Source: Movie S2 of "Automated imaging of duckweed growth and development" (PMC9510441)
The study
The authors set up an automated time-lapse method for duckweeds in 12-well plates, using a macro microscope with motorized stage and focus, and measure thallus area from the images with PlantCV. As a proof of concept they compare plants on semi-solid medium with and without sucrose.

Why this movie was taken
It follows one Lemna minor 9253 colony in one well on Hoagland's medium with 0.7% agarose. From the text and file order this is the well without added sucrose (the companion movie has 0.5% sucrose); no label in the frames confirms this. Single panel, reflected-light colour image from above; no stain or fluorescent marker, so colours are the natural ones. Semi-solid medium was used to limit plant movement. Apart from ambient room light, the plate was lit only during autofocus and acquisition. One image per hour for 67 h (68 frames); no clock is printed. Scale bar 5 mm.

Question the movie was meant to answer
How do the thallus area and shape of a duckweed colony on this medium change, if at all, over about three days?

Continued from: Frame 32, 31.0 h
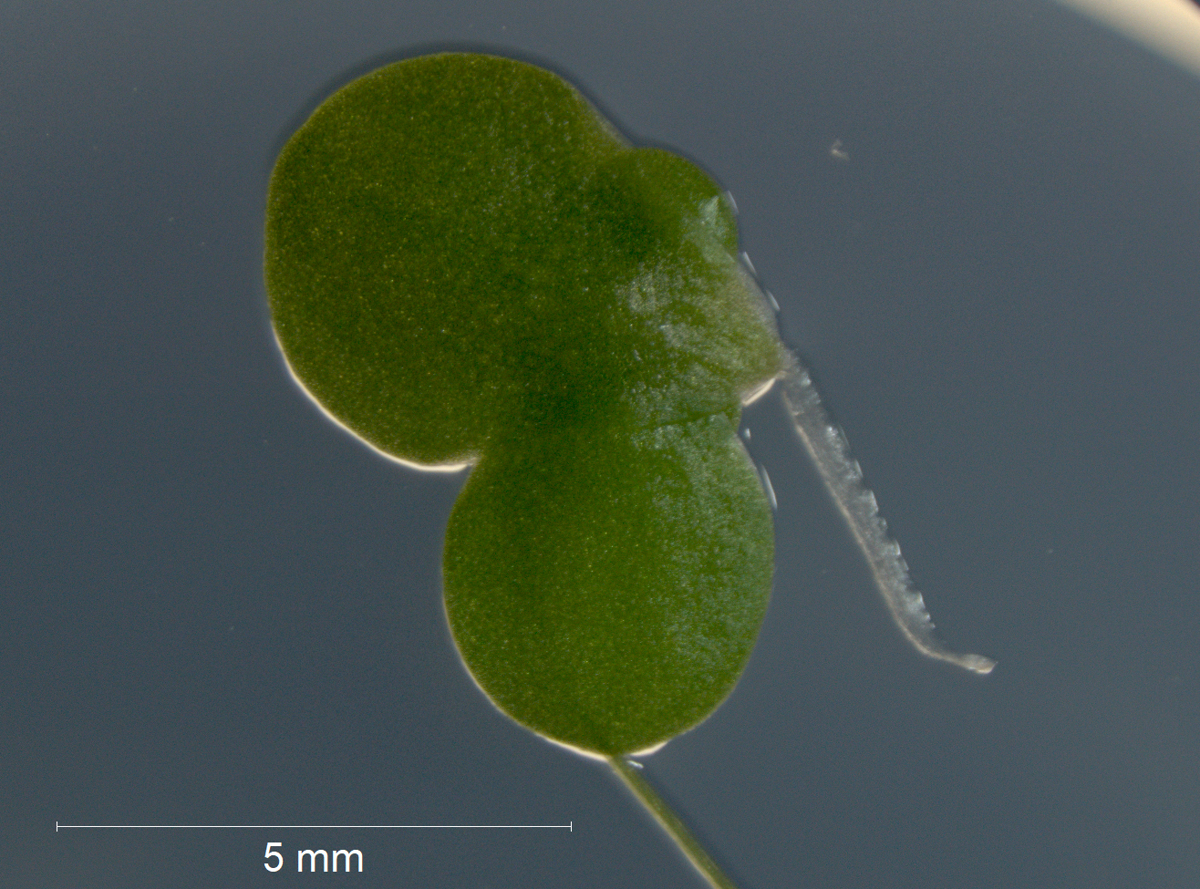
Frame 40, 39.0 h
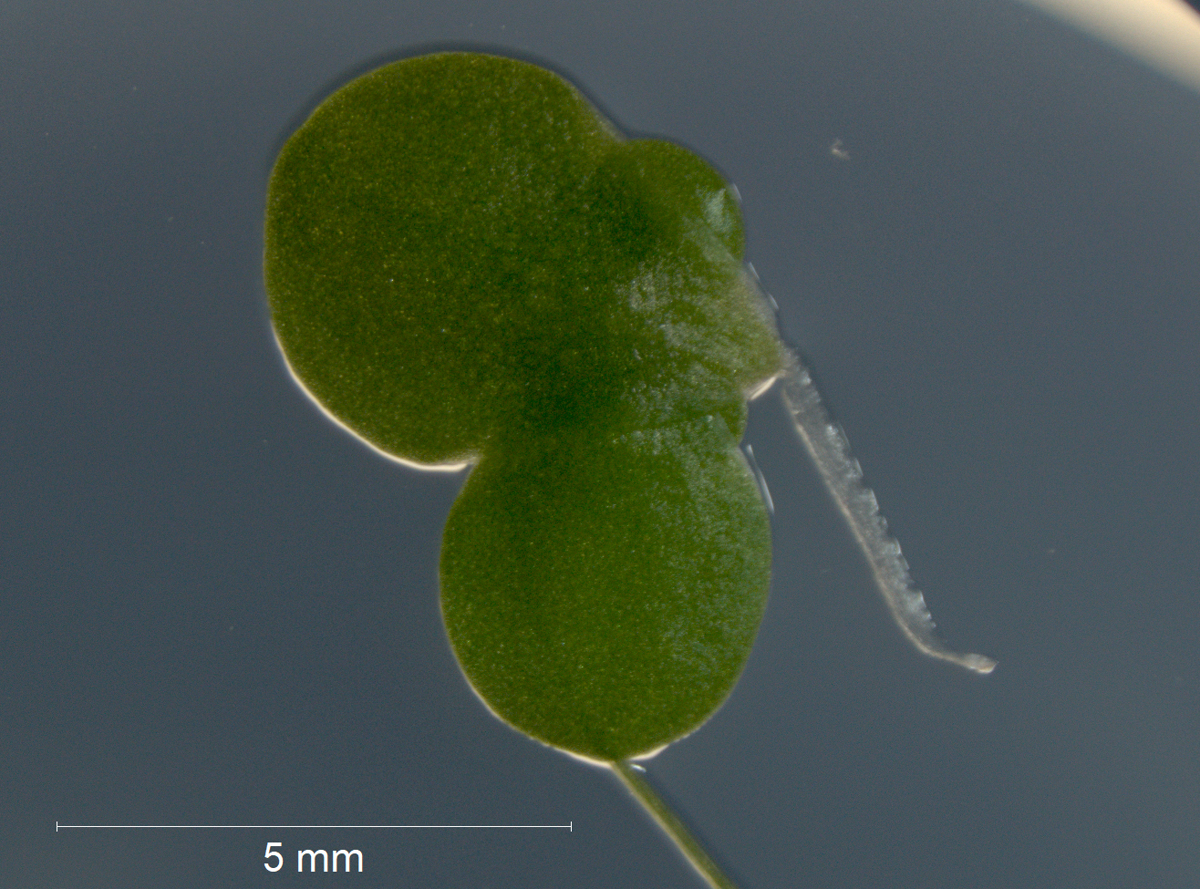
Growth now speeds up in the youngest tissue. The small lobe pushes out about 0.085 mm in eight hours, near 0.01 mm per hour and about half again its earlier pace, while the upper frond keeps its outline and the colourless strand hardly moves. This supports a daughter expanding from one pouch of the mother, probably by turgor-driven cell enlargement.

On the other side of the mother's pale base, the narrow green margin beside the lower frond gradually grows into a small bulge, moving out by about 0.06 mm. It may be the next daughter emerging from the same pouch, since each pouch forms fronds in succession, but a first daughter of the lower frond or an exposed pouch edge could look similar.

The lower frond advances about 0.07 mm, nearly as fast as before, and swings a further 0.7 degrees away from the bulge without widening, as if its stipe is bending or new tissue is pushing it. Visible colony area rises about 1.4%, faster than in the first day but far from the 8 to 12% of a two- to three-day doubling, consistent with carbon limitation.

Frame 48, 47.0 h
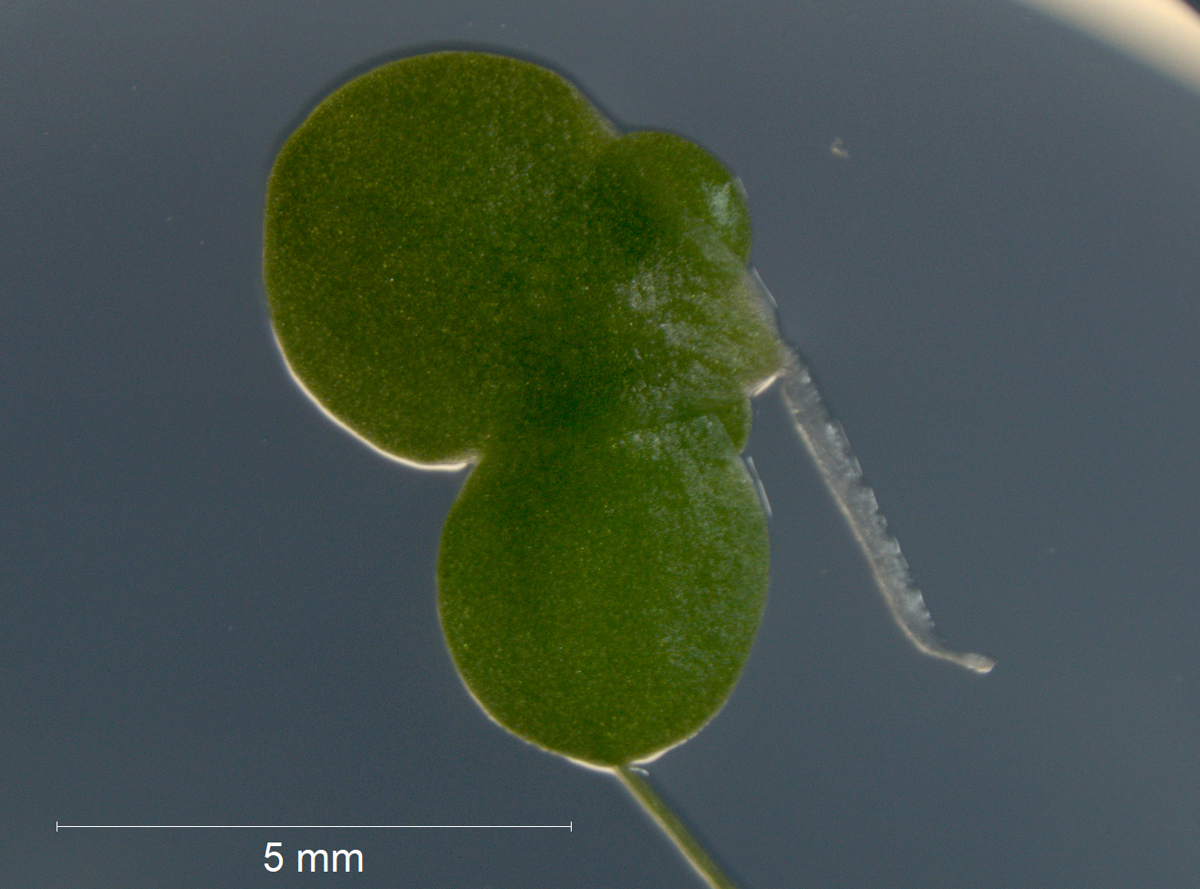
The small lobe and the bulge on the other side of the mother's base both keep enlarging, so young fronds are probably growing in both her pouches. The lobe extends another 0.08 mm or so along its free margin, about the same pace as in the previous eight hours, while the mother keeps her outline. The bulge gradually pushes out about 0.05 mm and spreads along the lower frond's flank. This growth supports a new daughter emerging behind its older sister more than a merely uncovered pouch edge, although a daughter of the lower frond itself remains possible.

The lower frond advances about 0.055 mm, somewhat more slowly than before, and swings another 0.4 degrees away from the bulge without clear widening. Its surface pattern does not stretch, so its blade is carried rather than growing: the expanding bulge or its own elongating or bending stipe could displace it. Visible colony area again rises about 1.4%. Cells in the young tissue probably still enlarge by turgor, with low carbon supply possibly limiting the pace.

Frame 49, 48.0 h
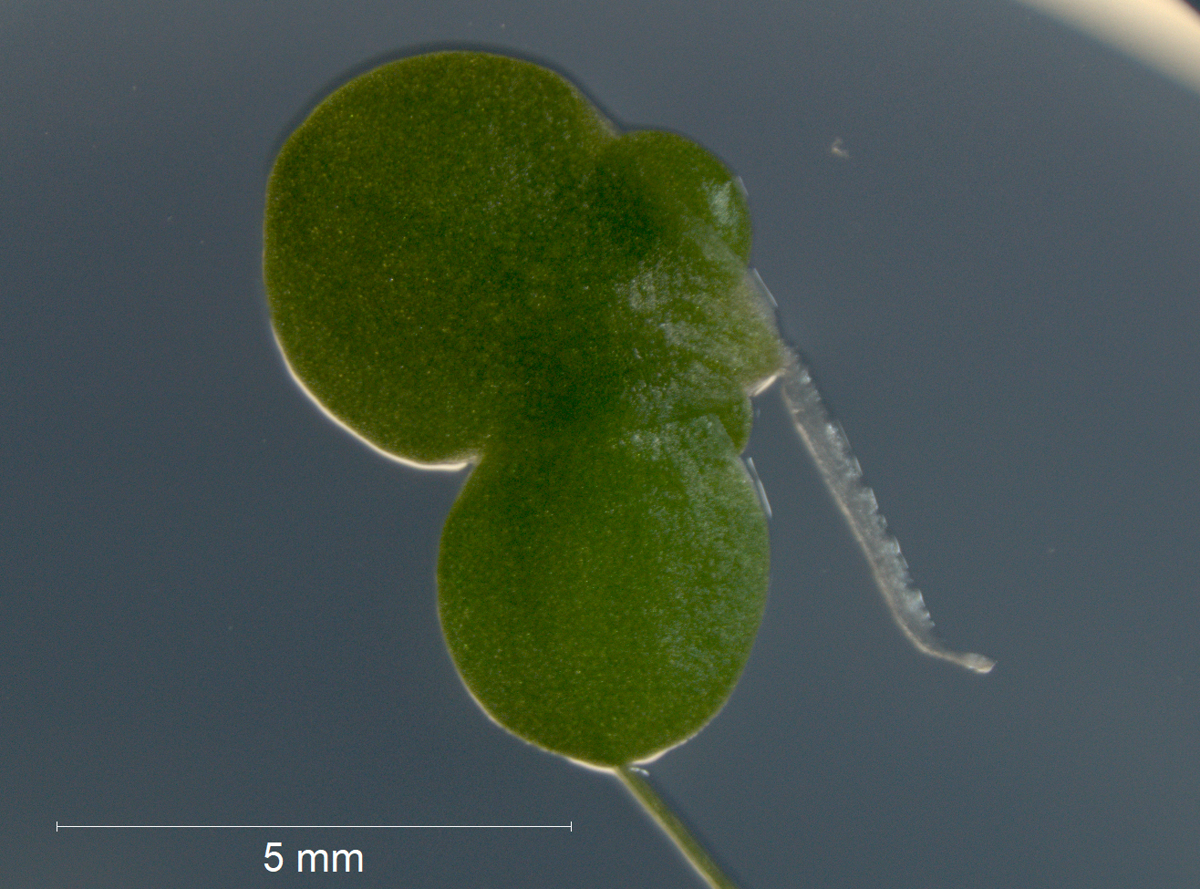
The colony keeps its slow pace in this hour, with nothing new appearing. The small lobe gains about 0.008 mm and the lower frond moves about 0.006 mm, both close to their average over the previous eight hours, and the bulge beside the mother's base gains perhaps 0.004 mm. Steps this small are near the limit of what can be resolved, but they continue in the same directions, which fits steady cell enlargement rather than a pause. The interval also argues against a sudden burst of expansion or a frond breaking away.

The mother keeps her outline, as expected of mature tissue, and all the fronds remain green and turgid, without visible wilting or bleaching. The colony probably still has the turgor needed for expansion, while limited carbon supply remains a plausible but untested reason for its slow pace.

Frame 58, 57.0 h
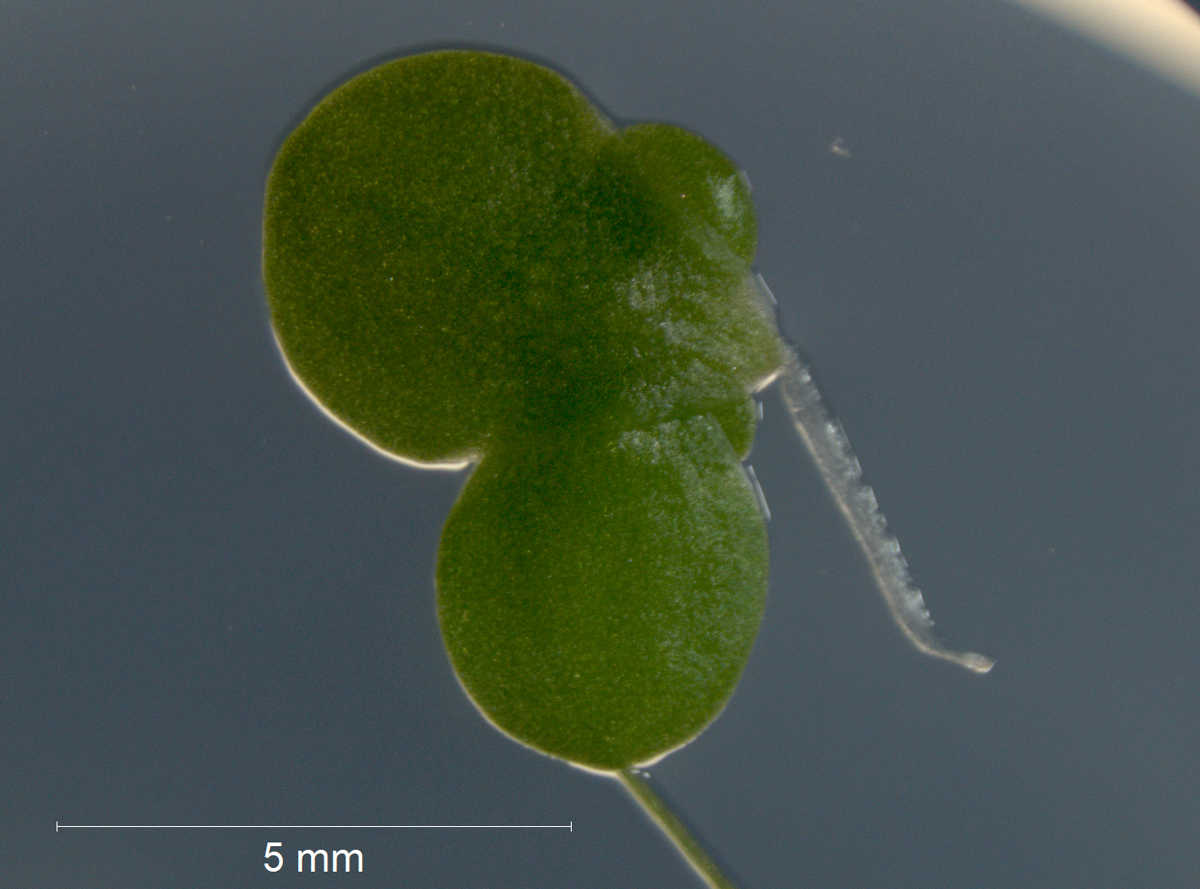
All the young parts keep growing, each a little more slowly than before. The small lobe pushes out by about 0.065 mm in nine hours, roughly 0.007 mm per hour against nearly 0.01 before, while the mother hardly changes. Its cells are probably still enlarging by turgor.

The bulge in the other pouch protrudes 0.03 to 0.05 mm farther and extends along its older sister's flank. That sister still slides outward by about 0.045 mm, only moderately slower than before, but her swing away from the bulge has almost ended, at about 0.1 degrees, and her width is unchanged. The bulge's margin moves out sideways while the sister hardly swings, which is hard to explain as mere uncovering and strengthens the case for a new daughter. The sister's blade does not stretch, so she is probably near her final size and is being carried by her stipe or by tissue at her base.

Visible colony area rises about 1.3%, against roughly 9 to 14% at a two- to three-day doubling. Budding apparently continues on little carbon, perhaps from the mother's reserves, without visible yellowing.

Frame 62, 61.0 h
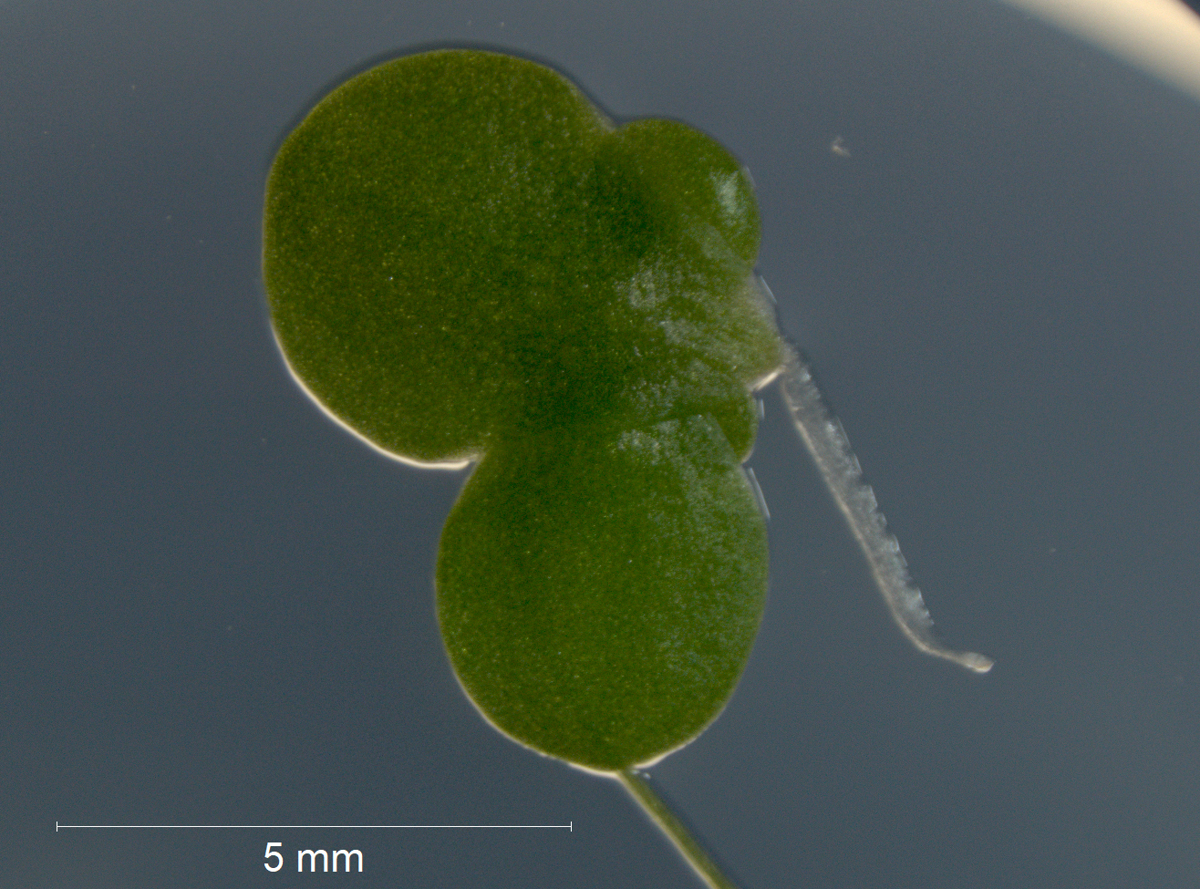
The small lobe picks up to its earlier pace while its older sister slows further but does not stop. The lobe pushes out about 0.04 mm in four hours, again near 0.01 mm per hour, against a mother that keeps her outline. Continued enlargement fits turgor-driven cell expansion, with some division possible but invisible here.

The bulge in the opposite pouch gains about 0.02 mm, in its earlier direction. The older sister still slides out by about 0.015 mm, no longer swings and does not widen. This supports the view that her blade is near its final size and that whatever pushes her out, her stipe or the tissue at her base, is slowing.

Visible colony area rises about 0.5%, against roughly 4 to 6% at a two- to three-day doubling, so growth remains local and slow, probably limited by carbon. The fronds stay green and turgid, with no visible sign of decline.

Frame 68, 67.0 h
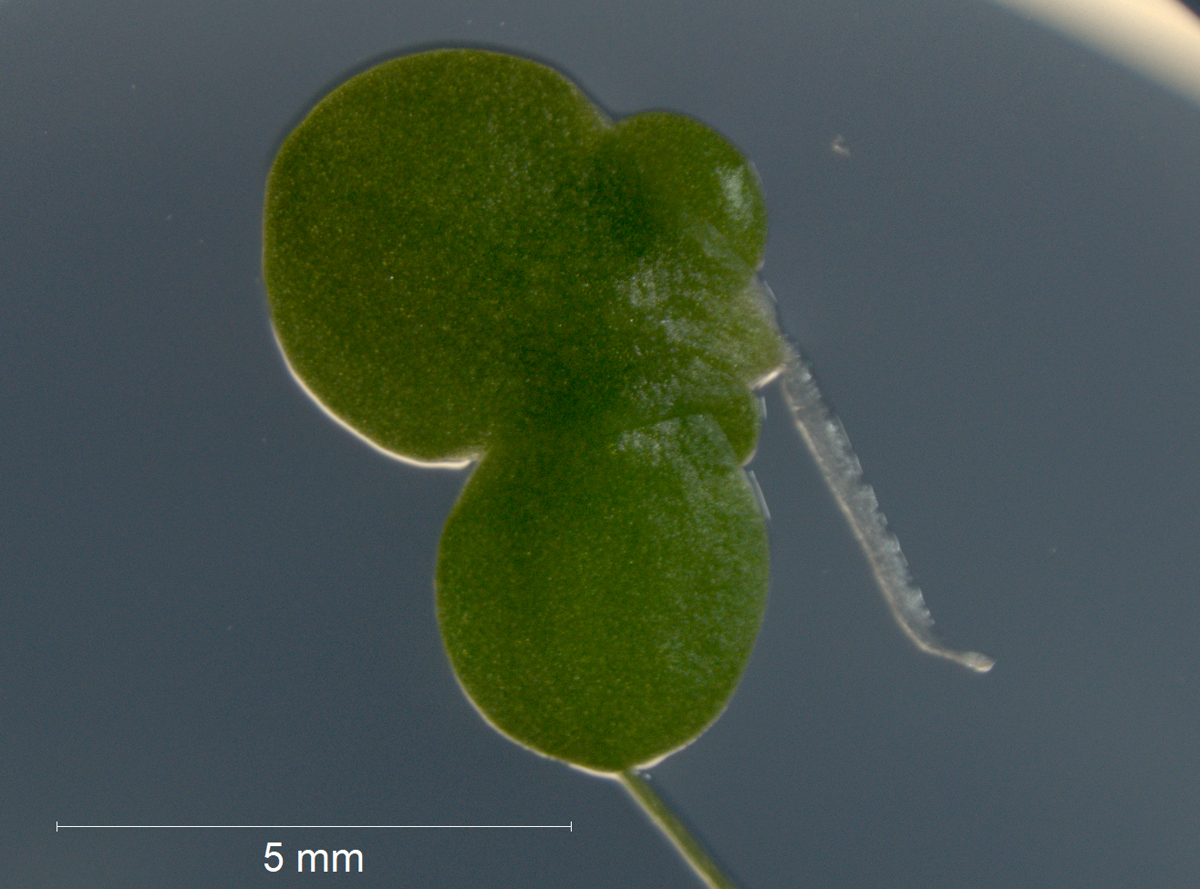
The colony ends the recording still budding slowly, with nearly all its growth in the youngest tissue. The small lobe gradually pushes out about 0.07 mm beyond the mother's shoulder in six hours, near 0.01 mm per hour, while the mother keeps her outline. The bulge in the opposite pouch gains about 0.025 mm. Its older sister moves out only about 0.02 mm without swinging, further supporting a new daughter rather than uncovered tissue.

Visible area rises about 1%, against 6 to 9% at a two- to three-day doubling. Over 67 h it has gone from about 23 to 25.3 mm², a gain near 10%, so the colony changes shape more than size. Nearly half of the gain is the small lobe; nearly half is the older sister sliding out from beneath the mother, and the bulge and mother add little. Fronds stay joined, green and turgid, which suggests that turgor suffices and carbon is probably limiting, with reserves or weak photosynthesis feeding the daughters. This well alone cannot test that; the sucrose comparison bears on it.

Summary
A *Lemna minor* colony grows by budding: meristems in two pouches beside a mother frond's base form daughters, whose cells divide and then enlarge under turgor. Here the large upper frond is probably the mother, and she keeps her outline throughout, stretching by less than 0.5%. Slow growth is under way from the first hours. The lower frond, probably her oldest attached daughter, slides out from beneath her by about 0.22 mm by 31 h and 0.44 mm by 67 h. It moves fastest from 25 to 39 h, near 0.009 mm per hour, and slows to about 0.0035 by the end. Its blade stretches by less than 1% and swings about 3 degrees, so it is carried outward, probably by an elongating stipe or hidden base or pushed by its younger neighbour; sliding remains possible.

The small lobe pushes out by about 0.55 mm in all, at 0.005 to 0.007 mm per hour before 31 h and near 0.01 mm per hour for most of the time after. It becomes a rounded frond set off by a notch from the mother's base. A bulge shows in the opposite pouch region by about 31 h and enlarges to 67 h, probably another daughter. All fronds stay joined and green, without visible wilting. Low light probably limits carbon, but the movie does not test this.

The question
This movie answers the question well for visible area: shape change is clear, area change is small. Visible thallus area rises from about 23 to 25.3 mm² in 67 h, near 10%, which would be a doubling in about 20 days. Nearly half comes from the small lobe and nearly half from the lower frond sliding out, so part of the gain is uncovered rather than new tissue. The frames at 31, 48 and 67 h show the shape change best: the mother is static, the lobe rounds out, a bulge fills the notch beside the lower frond, and the colony lengthens. The colony in the companion movie gains about 53% in the same time, mostly from young fronds. That fits a sucrose effect, but its condition is only inferred, it starts with more growing fronds, and one colony each cannot show why growth here is slow. Hidden tissue is not measured.

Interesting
First, the daughters appear to follow an alternating order: lower frond, then lobe in the opposite pouch, then bulge behind the lower frond. Daughters alternate between the two pouches in other *Lemna* work (PMC8697765, PMC8542802). I am moderately sure; the bulge could instead be the lower frond's own daughter, and longer recordings with side views or clearing of the pouches could test it.

Second, the lower frond swings only from about 10 h to 57 h, away from the side where the bulge appears, and the swing starts before the bulge is visible. A hidden bud may be pushing its older sister aside, or her stipe may be bending on its own. The timing is clear, the cause speculative; removing the young bud or imaging the stipe from below could separate these.

Third, the colourless strand from the mother's base keeps its length and bend for 67 h, while budding continues. It may be a dead root the colony no longer needs, with uptake through fronds or the green root. I am sure it is static, unsure it is dead; viability staining and root excision would test this.

